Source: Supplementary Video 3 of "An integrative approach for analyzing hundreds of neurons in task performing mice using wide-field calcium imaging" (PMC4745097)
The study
The authors image hippocampal CA1 through an implanted window in awake, head-fixed female C57BL/6 mice during trace eye-blink conditioning (350 ms tone, 250 ms gap, 100 ms air puff to one eye), using a wide-field epifluorescence microscope (10X objective) and a scientific CMOS camera.

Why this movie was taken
It is a magnified view of one region of the recording, centred on a single region of interest (ROI 266), outlined in black. Neurons express the calcium sensor GCaMP6f from an injected AAV (synapsin promoter); brighter grey means higher calcium. Single panel, 201 x 201 pixels, about 1.31 µm per pixel (about 264 µm across). Recording was at 20 Hz; the 301 frames would span about 15 s if none were skipped, but no clock is printed and the timing for this clip is not stated. Where the tone and puff fall in it is also not stated; no trial label is visible in the first or last frame.

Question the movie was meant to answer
How does the fluorescence of the outlined cell behave over time in relation to the trial, compared with the cells around it?

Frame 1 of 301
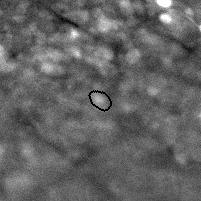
We are looking at neurons of hippocampal CA1 in an awake mouse, probably mostly pyramidal cells, although the synapsin promoter also permits expression in interneurons. When such a cell fires, voltage-gated channels admit calcium, which binds GCaMP6f and raises its fluorescence; in other preparations this signal rises within tens to about a hundred milliseconds and fades over several hundred as calcium is pumped out. A burst therefore outlasts its spikes. Trace conditioning leaves a silent gap between tone and puff, and lesion studies show that learning across such a gap depends on the hippocampus. The movie asks whether the outlined neuron's calcium follows the trial or goes its own way.

At the start, the outlined cell is modestly brighter than the tissue around it, while two nearly saturated cells lie farther off and several intermediate, rounded somata sit between. One frame cannot separate recent firing from strong sensor expression or a high resting calcium level, so this is only a baseline for comparison. Dark, narrow tracks between cells are probably blood vessels, where haemoglobin absorbs light. The hazy glow likely comes from neuropil and out-of-focus cells, which wide-field imaging mixes into each soma's signal.

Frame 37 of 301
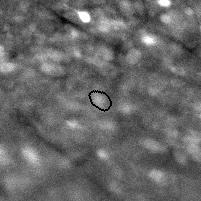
A scattered subset of CA1 neurons becomes active in two steps while the outlined cell stays near its starting level. The population is quiet until about frame 22. Then a soma beside a vessel brightens from 23 and saturates by 31, and a few others, one along another vessel and two below the outlined cell, rise between about 25 and 31. Calcium probably enters these cells during separate bursts.

At frames 36 and 37 the pattern changes: more than a dozen further somata, on several sides of the outlined cell, begin to rise within about 100 ms if no frames were skipped, just after a faint diffuse brightening of the whole field. Vessels and steady somata hold their position and sharpness, so movement or refocusing is an unlikely cause.

Such a close start, with silent cells in between, suggests shared input to selected neurons rather than a wave passing from neighbour to neighbour. The authors' legend puts the start of the recording 5 s before the cue, and no trial label shows, so tone and puff are unlikely drivers. A movement-related state or a spontaneous network event fits better.

One of the two initially bright cells fades over the same period, so part of its early brightness was probably calcium left from earlier firing, now being cleared.

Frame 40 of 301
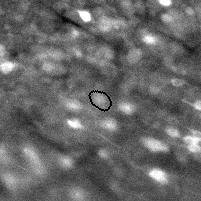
The network event builds: neurons that began to brighten at frames 36 and 37 keep loading calcium at each frame to 40, including the four bright somata nearest the outlined cell. A steady climb over about 0.2 s fits bursts that add calcium faster than it is cleared.

The cells brighten in place. The tissue moves by less than about 1 µm and the vessels keep their contrast, so a change of focal plane is not needed to explain the surge. The small soma below the outlined cell dims because it had already peaked near frame 30 and is clearing. The elongated cell farther off seems to change shape because its rounded part fades after 35 while an adjoining body stays bright. Thin processes, probably dendrites, and a ring-like soma come into view as calcium fills them; the ring is expected where the nucleus holds little sensor. Movement often accompanies hippocampal activity in other studies, so a movement-related drive remains possible.

The outlined neuron rises by only about 5%, about as much as the haze around it, while its neighbours climb strongly, so there is no sign of a burst in it.

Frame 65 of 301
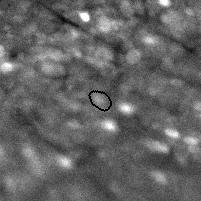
The active CA1 neurons pass their peak and begin clearing calcium, each on its own schedule. The two somata on one side of the outlined cell fade from about frame 41 and are nearly lost in the background by about 57. The two on its other side keep rising until about 44 to 48, then decline slowly and are still bright at 65. Differences in burst timing and length, and in calcium load or extrusion, probably explain this spread. If no frames were skipped, the decay takes about a second, plausible for GCaMP6f after a burst.

The somata dim in place, and the ring-like soma also fades gradually rather than vanishing, as expected of calcium in cytoplasm around a sensor-poor nucleus. The fine processes below the outlined cell grow faint by 44, sooner than the somata; a small volume would speed their clearance.

The outlined neuron shows no distinct transient but ends about 10% below its starting level by 65. The tissue around it is back to its own starting level, so less haze does not explain this. It is probably losing calcium left from activity before the clip, although a slight focal drift could do the same.

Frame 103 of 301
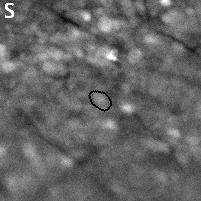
The CA1 neurons that burst earlier are still clearing calcium when an "S" appears at frame 101, which the authors' legend defines as the sound. The earlier surge came more than three seconds before it, so that surge was not a response to this tone; spontaneous or movement-related activity fits better.

The two somata beside and below the outlined cell fade smoothly in place yet remain above background at 103, nearly three seconds past their peak. That is slow for one GCaMP6f transient, so continued spiking or a large calcium load is likely.

A compact spot at the edge of a pale soma above the outlined cell begins to brighten at about frames 99 to 100, just before the label, and is intense by 103. Its start probably precedes the tone, so the tone is an unlikely trigger, though it may add to the rise.

At frame 102 the whole tissue smears for one exposure and is sharp again by 103. The mouse probably twitches within about 0.1 s of tone onset. The outlined neuron shows no burst.

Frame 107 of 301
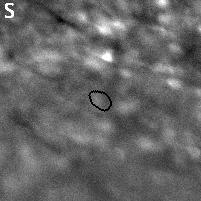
The hippocampal tissue itself moves here, probably because the mouse startles, blinks or shifts its body soon after the tone begins. At frame 106 the somata smear along one shared diagonal, as they would if CA1 slid during a single exposure. By 107 most outlines are compact again, but cells are displaced by about 3 to 5 µm, several times the brain motion of up to about 1.8 µm reported in running head-fixed mice on a cushioned wheel (PMC5327464). A vessel above and to one side of the outlined cell has vanished while the vessel on the opposite side stays recognizable, so the tissue has probably tilted or shifted unevenly in depth as well.

The outlined neuron almost disappears: its excess over the surrounding tissue falls from nearly 30% at 105 to about 7% at 107. So abrupt a loss fits tissue leaving focus, not calcium clearance, and a modest response could now be missed.

Several somata above the outlined cell already begin to brighten at about 104 to 105, before the jolt, so refocusing is not the whole reason compact cells appear near the lost vessel. The flare beside the pale soma stays intense through the jolt, which modestly favours genuine calcium elevation there too.

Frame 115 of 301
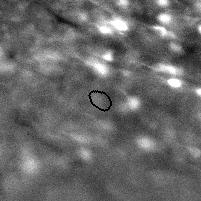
A subset of CA1 neurons keeps loading calcium across the silent gap. "D", the delay, spans frames 108 to 112 and "P", the puff, frames 113 and 114. With seven frames of "S", these match 350, 250 and 100 ms at 20 Hz, so no frames were skipped.

The somata above and to one side of the outlined cell that began to rise during the tone climb steadily through 112, so the puff cannot have started their rise. The tone, its memory trace or the movement at 102 and 106 could have. Outlines are roughly steady after 107 while brightness climbs, favouring real bursts, although the tissue is still displaced and the vessel among these cells still invisible, so the new plane may expose some of them. One soma turns from a faint ring to nearly saturated, and a thin process, probably a dendrite, brightens with its neighbour.

A compact soma beside the outlined cell also rises, apparently distinct from the hazier one there earlier. The outlined neuron shows no rise through the delay, but it is out of focus, sitting about 15 to 20% below its level before the jolt. Its silence here is therefore weak evidence.

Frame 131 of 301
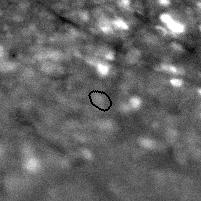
After the puff, most CA1 neurons that loaded calcium earlier begin to dim, while one new neuron fires strongly. Far above and to one side of the outlined cell, a second body lights up against an already bright soma. It first rises at about frames 115 to 116, only 0.1 to 0.15 s after the puff begins, and nearly saturates by 126. It climbs well beyond its level before the jolt and stays high, so returning focus cannot explain all of it. A puff-evoked or blink-related burst would fit, but one trial cannot separate that from chance or a late tone response.

The tissue is also sliding back: the lost vessel regains most of its contrast between about 117 and 130. The dimming of the paired somata near it and of the two on the far side is therefore probably calcium clearance mixed with loss of focus, as is the fading of thin processes by about 123 and the reappearance of a pale disc-like soma.

The outlined neuron creeps up from about 103 to 113 brightness units, still below its 125 before the tone. This gradual recovery follows the tissue's return and shows no sharp transient, so there is no clear puff response, though a small one could be hidden.

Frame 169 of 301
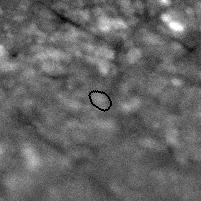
The CA1 network returns toward rest: calcium falls in nearly all the neurons that loaded around the tone and delay, and no new strong burst appears. The bright soma above the outlined cell, the compact one beside it and the two on the far side dim smoothly over about 1.9 s. The vessels are sharp again and the remaining slide of the tissue is only about a micrometre, so clearance explains most of this decline. Such a slow tail suggests large calcium loads or some continued spiking. As the compact signals fade, paler bodies remain, probably resting sensor fluorescence and out-of-focus cells.

The pair that flared after the puff outlasts the others, although saturation hides its early decline. A thin process beside it persists until about 144, so not all processes faded early.

The outlined neuron regains almost all the brightness it lost at the jolt, rising smoothly by about 10% to 2.8 s after the puff. A rise this slow, in step with the returning tissue, is refocusing rather than firing. With the cell now near its earlier appearance, the absence of a sharp transient is more trustworthy.

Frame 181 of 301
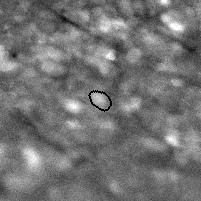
CA1 becomes active again in two stages, and the outlined neuron shows its first convincing rise. From about frame 171, three widely separated somata load with calcium while most others stay quiet: one beside the outlined cell, one beyond the vessel and one on the far side. They climb over about 0.3 to 0.4 s, as repeated spiking would produce.

Then, at 180 and 181, the whole field brightens by about 9%, cell-free tissue and vessels included, and about a dozen cells start to rise within the same 100 ms. The diffuse glow could be calcium in neuropil and out-of-focus cells, spread by wide-field optics, or a change in illumination; the movie cannot say. The outlined neuron rises about 27%, three times as much, so most of its increase is its own. A compact spot above it and two bodies below it also exceed the glow.

Vessels hold position and the tissue barely moves, so near-simultaneous bursts are likelier than a shift. Shared input, perhaps a movement-related or sharp-wave event, could recruit them. Ripples occur in immobile head-fixed mice in other work (PMC5327464), but neither is measured here.

The outlined neuron's rise comes about 3.4 s after the puff, too late for a prompt response.

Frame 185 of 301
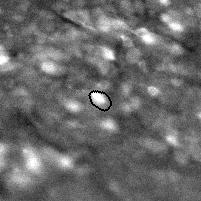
The outlined neuron is now bursting: its calcium climbs frame by frame from 181 to near saturation by 185, about 3.6 s after the puff. A rise over about 0.2 s fits several spikes adding calcium faster than it is cleared. The diffuse glow subsides over the same frames, so haze cannot explain the rise.

It has company. A soma beside the upper vessel, the compact one above, one below and others farther off brighten in parallel, suggesting shared input to a subset. Most of these cells began within about 0.2 s of the glow.

The response differs from cell to cell. A small body below the outlined neuron flashes at 181 and is fading by 185, as a brief burst would. Meanwhile thin processes along the vessel, probably dendrites, and a ring-like soma become visible as they load with calcium. Cells and vessels stay within about 1 µm of where they were, so any focal change is small and real calcium entry is the better reading. The timing argues against a prompt response to tone or puff.

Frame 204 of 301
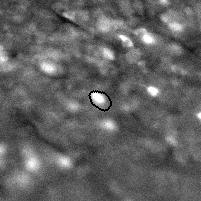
The outlined neuron holds a high calcium load for about a second, while its companions peak and clear at different times. It is fullest around frames 188 to 195 and recedes only slightly by 204, about 4.5 s after the puff. Slow clearance, continued spiking or both could sustain this, and saturation hides the true peak. Because the glow persists in place while the soma above and the one beside it fade, a passing focal shift is an unlikely explanation.

Recruitment continues meanwhile. A soma across from the outlined cell goes from faintly ring-like at 185 to saturated by 191 to 195, and a thin process, probably a dendrite, lights up with it and then fades before the soma does. A crescent-shaped cell beneath the upper vessel rises until about 195 and stays bright around a dimmer patch, perhaps its nucleus. These staggered bursts suggest that any shared input lasts several hundred milliseconds or is followed by independent firing.

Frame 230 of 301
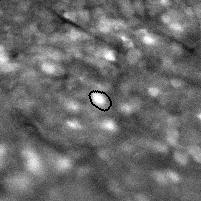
The outlined neuron slowly clears calcium for about 1.1 s, then brightens again with many neighbours at about 5.8 s after the puff. From frame 204 to 226 its bright core shrinks and dims, still well above its starting level, so clearance is slow or sparse spiking continues. The soma across from it and the crescent-shaped cell fade too, each at its own rate. One distant soma fires largely alone, peaking near 217 and dimming by 226, so single neurons still burst between the larger events.

At 228 the whole field brightens by about 6% in one frame, as it did near 181, and many cells begin to rise over the next 0.15 s. The somata above and below the outlined neuron and another beside it climb far more than the glow, while the crescent-shaped cell and the soma across do not. This selectivity fits a second shared input to a subset, and vessels and tissue hold still, so refocusing is not needed.

The outlined neuron gains about 15% by 230. Its first step merely matches the glow and only the later part exceeds it, so any new burst in it is weak.

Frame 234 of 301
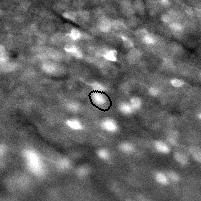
The outlined neuron drops out of the network event just as many other CA1 cells load with calcium, about 6 s after the puff. Its bright core shrinks from frame 231 to 234, far faster than its earlier 1.1 s decline. The diffuse glow fades over the same frames and accounts for roughly half of this drop, so the rebound at 230 was at most a brief, weak burst.

Two somata below the upper vessel, the angular one above, both below and several farther off climb over about 0.2 s or hold high, as bursting cells would. The hazy soma beside the outlined cell resolves into two bodies as a second neuron there loads. Vessels hold position, and this selectivity again suggests shared input to a subset. Several other somata dim together: they are clearing calcium from the event before, and they lose the glow as well.

A separate body with a thin, dendrite-like process brightens against the outlined neuron's upper edge while that neuron fades. They are probably different cells, and its light could leak into the outlined region's signal.

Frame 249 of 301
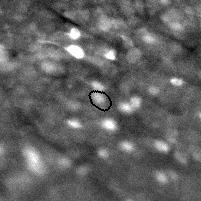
The network event winds down while one CA1 neuron keeps loading with calcium and the outlined cell continues to clear. The lower of the two somata beneath the upper vessel goes from patchy at frame 234 to fully saturated by about 244 and stays so at 249, about 6.7 s after the puff. Such a long rise suggests sustained spiking rather than one brief burst. A thin curved process that seems to leave its tip becomes visible by about 244, probably a dendrite carrying the same calcium rise.

The body against the outlined neuron's upper edge peaks near 237 to 239 together with its process, and both then fade. The outlined neuron dims throughout, including while that body brightens, which strengthens the view that they are separate cells. With vessels and most somata holding position, calcium clearance now explains its decline better than refocusing, and by 249 it is only modestly above the surrounding tissue. The angular soma and several others also dim, each at its own rate.

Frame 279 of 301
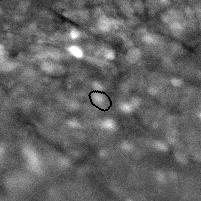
CA1 returns toward rest over about 1.5 s, with no new burst in view. The angular soma, the two below the outlined neuron and several farther off dim gradually in place. Vessels and cell outlines hold still, so calcium clearance explains this better than refocusing. The pair beside the outlined cell separates in time, one body fading well before the other, as expected of two neurons with different calcium loads or firing histories.

The neuron beneath the upper vessel stays saturated at its core, but its saturated area shrinks and its curved process is largely lost by about 264. Its calcium is therefore probably falling too, with clipping hiding the early decline.

The outlined neuron barely changes, about 8.3 s after the puff, even as the body on its upper edge fades. It has probably nearly finished clearing its late burst by 249; what remains is likely resting sensor fluorescence plus haze, with little leakage from that neighbour.

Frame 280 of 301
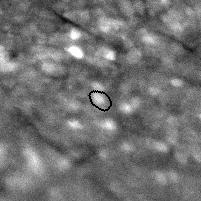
The CA1 field brightens all at once here, so the jump in the outlined neuron cannot yet be read as firing alone. Within one 50 ms frame, tissue everywhere gains about 13%, cell-free areas and vessels included, and the vessels keep the same contrast and position. That rules against movement or a new focal plane. Calcium in neuropil and out-of-focus cells, spread by wide-field optics, would give such a glow if many neurons fired together, and it resembles the steps near 181 and 228, which accompanied bursts. A change in illumination would look similar.

The outlined neuron rises by about 22%, clearly more than the glow, about 8.3 s after the puff. Part of its increase is therefore probably its own calcium, and GCaMP6f can begin to rise this fast. The angular soma above it and a soma below it also exceed the glow.

A continued climb while the glow recedes would favour a burst; a fall in step with the glow would not.

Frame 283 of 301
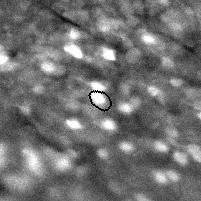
The outlined neuron fires another burst within a wider CA1 event, about 8.5 s after the puff. Its core brightens from 280 to 282 and is saturated by 283, as expected if calcium enters faster than it is cleared. The diffuse glow recedes over the same frames, which meets the test set at 280: this is the cell's own signal, not haze.

The event is tightly timed. Most of the neurons that join it begin to rise at frame 281, within about 50 ms of the glow, among them the body on the outlined cell's upper edge, the angular soma and one of the two somata below. A soma under the upper vessel and a small one on the far side dim slightly instead, so the input, probably shared, reaches only a subset. New pale somata emerge as they load with calcium.

Cells and vessels stay within about half a micrometre of where they were, and the vessels lose no contrast, so refocusing adds little. The long delay argues against a prompt puff response.

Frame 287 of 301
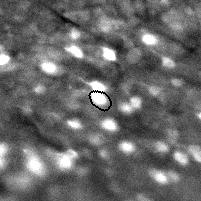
The outlined neuron sustains its burst: its core stays saturated from frame 283 to 287, about 8.7 s after the puff, and the saturated area grows slightly. The diffuse glow meanwhile falls by about 10%, to below its level before the event, which strengthens the case for real calcium entry, though clipping hides any further rise. The body on its upper edge also stays saturated while its thin process, probably a dendrite, becomes clearer, so some of its light may still leak into the outlined region.

Recruitment continues around them. The soma below the outlined cell on one side, another beyond it and one farther off above brighten steadily over about 0.2 s. In the adjacent pair, one body rises sharply from 285 as its partner dims slightly, supporting two separately firing neurons. The other soma below, which climbed until 283 to 285, now begins to fade, as does a small far-side soma. Such divergence, with tissue and vessels holding still, fits shared input with staggered responses.

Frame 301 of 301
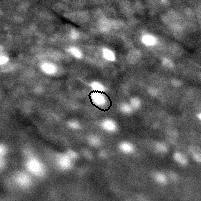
The CA1 event is ending unevenly: most recruited neurons clear calcium while the outlined cell still holds a high load, about 9.4 s after the puff. Its core remains saturated and shrinks only slightly by 301, so slow clearance, continued spiking or both could sustain it. The diffuse glow has sunk below its level at the start of the clip, so the persistence supports a real burst. The body on its upper edge stays saturated at its centre while its process thins, and one soma below and the adjacent pair dim steadily in place.

One hazy soma far below the outlined cell brightens gradually from about 289, probably a late or independent burst. A pale body nearer the outlined cell firms up, so slight focal drift may contribute.

On this trial, the outlined neuron showed no transient during the tone, the delay or the first three seconds after the puff, then joined shared events seconds later. However, the tissue jolt took it out of focus from the end of the tone until well after the puff. That argues against a strong prompt stimulus response here but cannot exclude a small one, and one trial cannot establish its tuning.

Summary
CA1 neurons admit calcium when they fire, and GCaMP6f brightens as it binds that calcium, then dims as the cell clears it. At 20 Hz, which the S, D and P durations support, tone, delay and puff begin at 5.0, 5.35 and 5.6 s. A few cells fired from about 1.1 s, and more than a dozen others then began to rise within about 100 ms near 1.75 s, well before the tone. The tissue blurred at 5.05 s, jolted at 5.25 s and ended up displaced by 3 to 5 µm, partly out of focus, returning over the next one to three seconds. Several somata began to load during the tone, at about 5.1 to 5.25 s, and kept loading through the delay. Another started 0.1 to 0.15 s after puff onset. Most then dimmed.

Multi-neuron events followed near 9.0, 11.4 and 14.0 s. Each began with a diffuse brightening of the whole field, by about 9, 6 and 13%, and many cells started to rise within about 0.2 s. The outlined neuron burst at 9.0 s, stayed bright for about a second, at most flickered at 11.4 s and was back near its starting level by 12.4 to 13.9 s. It burst again from 13.95 s and was still saturated at 15 s. Close onsets in selected cells fit shared input. Vessels and tissue held still in these events, so focal shifts do not explain them. The glow could be neuropil and out-of-focus calcium or a change in illumination; similar flashes occur in the authors' videos of another trial.

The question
The movie answers this partly. The outlined neuron showed no distinct transient before the trial, during tone or delay, or for about 3 s after the puff (frames 1 to 179), while several neighbours began to load during the tone (103 to 106) and one fired after the puff (115 to 126). But its signal was not flat. It fell by about 15% at the jolt (105 to 109) and recovered slowly to 169 as the tissue returned, so a small response to the tone, delay or puff could be hidden. It then rose at 180 to 189, about 3.4 s after the puff, and again from 280, each time well above the diffuse glow and together with some neighbours but not all. This argues against a strong prompt stimulus response on this trial. It agrees with the authors' legend, which reports spontaneous activity between trials and little activity during sound or puff across all trials. One trial cannot show its tuning or any slow after-effect.

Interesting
First, activity comes in near-synchronous volleys. At 36, 180, 228 and 280 many cells start within about 0.1 to 0.2 s, with a whole-field glow. Sharp-wave ripples, seen in immobile head-fixed mice in other work (PMC5327464), or movement-related input could drive them. The timing is clear but the cause is not. Field potential and movement recordings, with an illumination reference, would test it.

Second, some cells may be recruited together repeatedly. The two events that the outlined neuron joined share more cells than expected by chance, but only weakly (14 of 59 against about 10.5; rank correlation 0.39), and most other pairs of events share no more than chance. This could reflect recurring assemblies; my confidence is low. Many trials tested against shuffled data would help.

Third, several somata stay bright for one to three seconds. They may keep spiking, or heavy calcium loads and sensor buffering may slow clearance. Simultaneous electrical recording with unsaturated imaging would separate these.

Fourth, some cells rise from the tone through the delay and another after the puff, which could be a relay of activity bridging the gap or merely movement-related firing, since the mouse moved at the same moment. My confidence is low from one trial. Repeated trials, tone-alone and puff-alone controls, and eyelid tracking would test it.

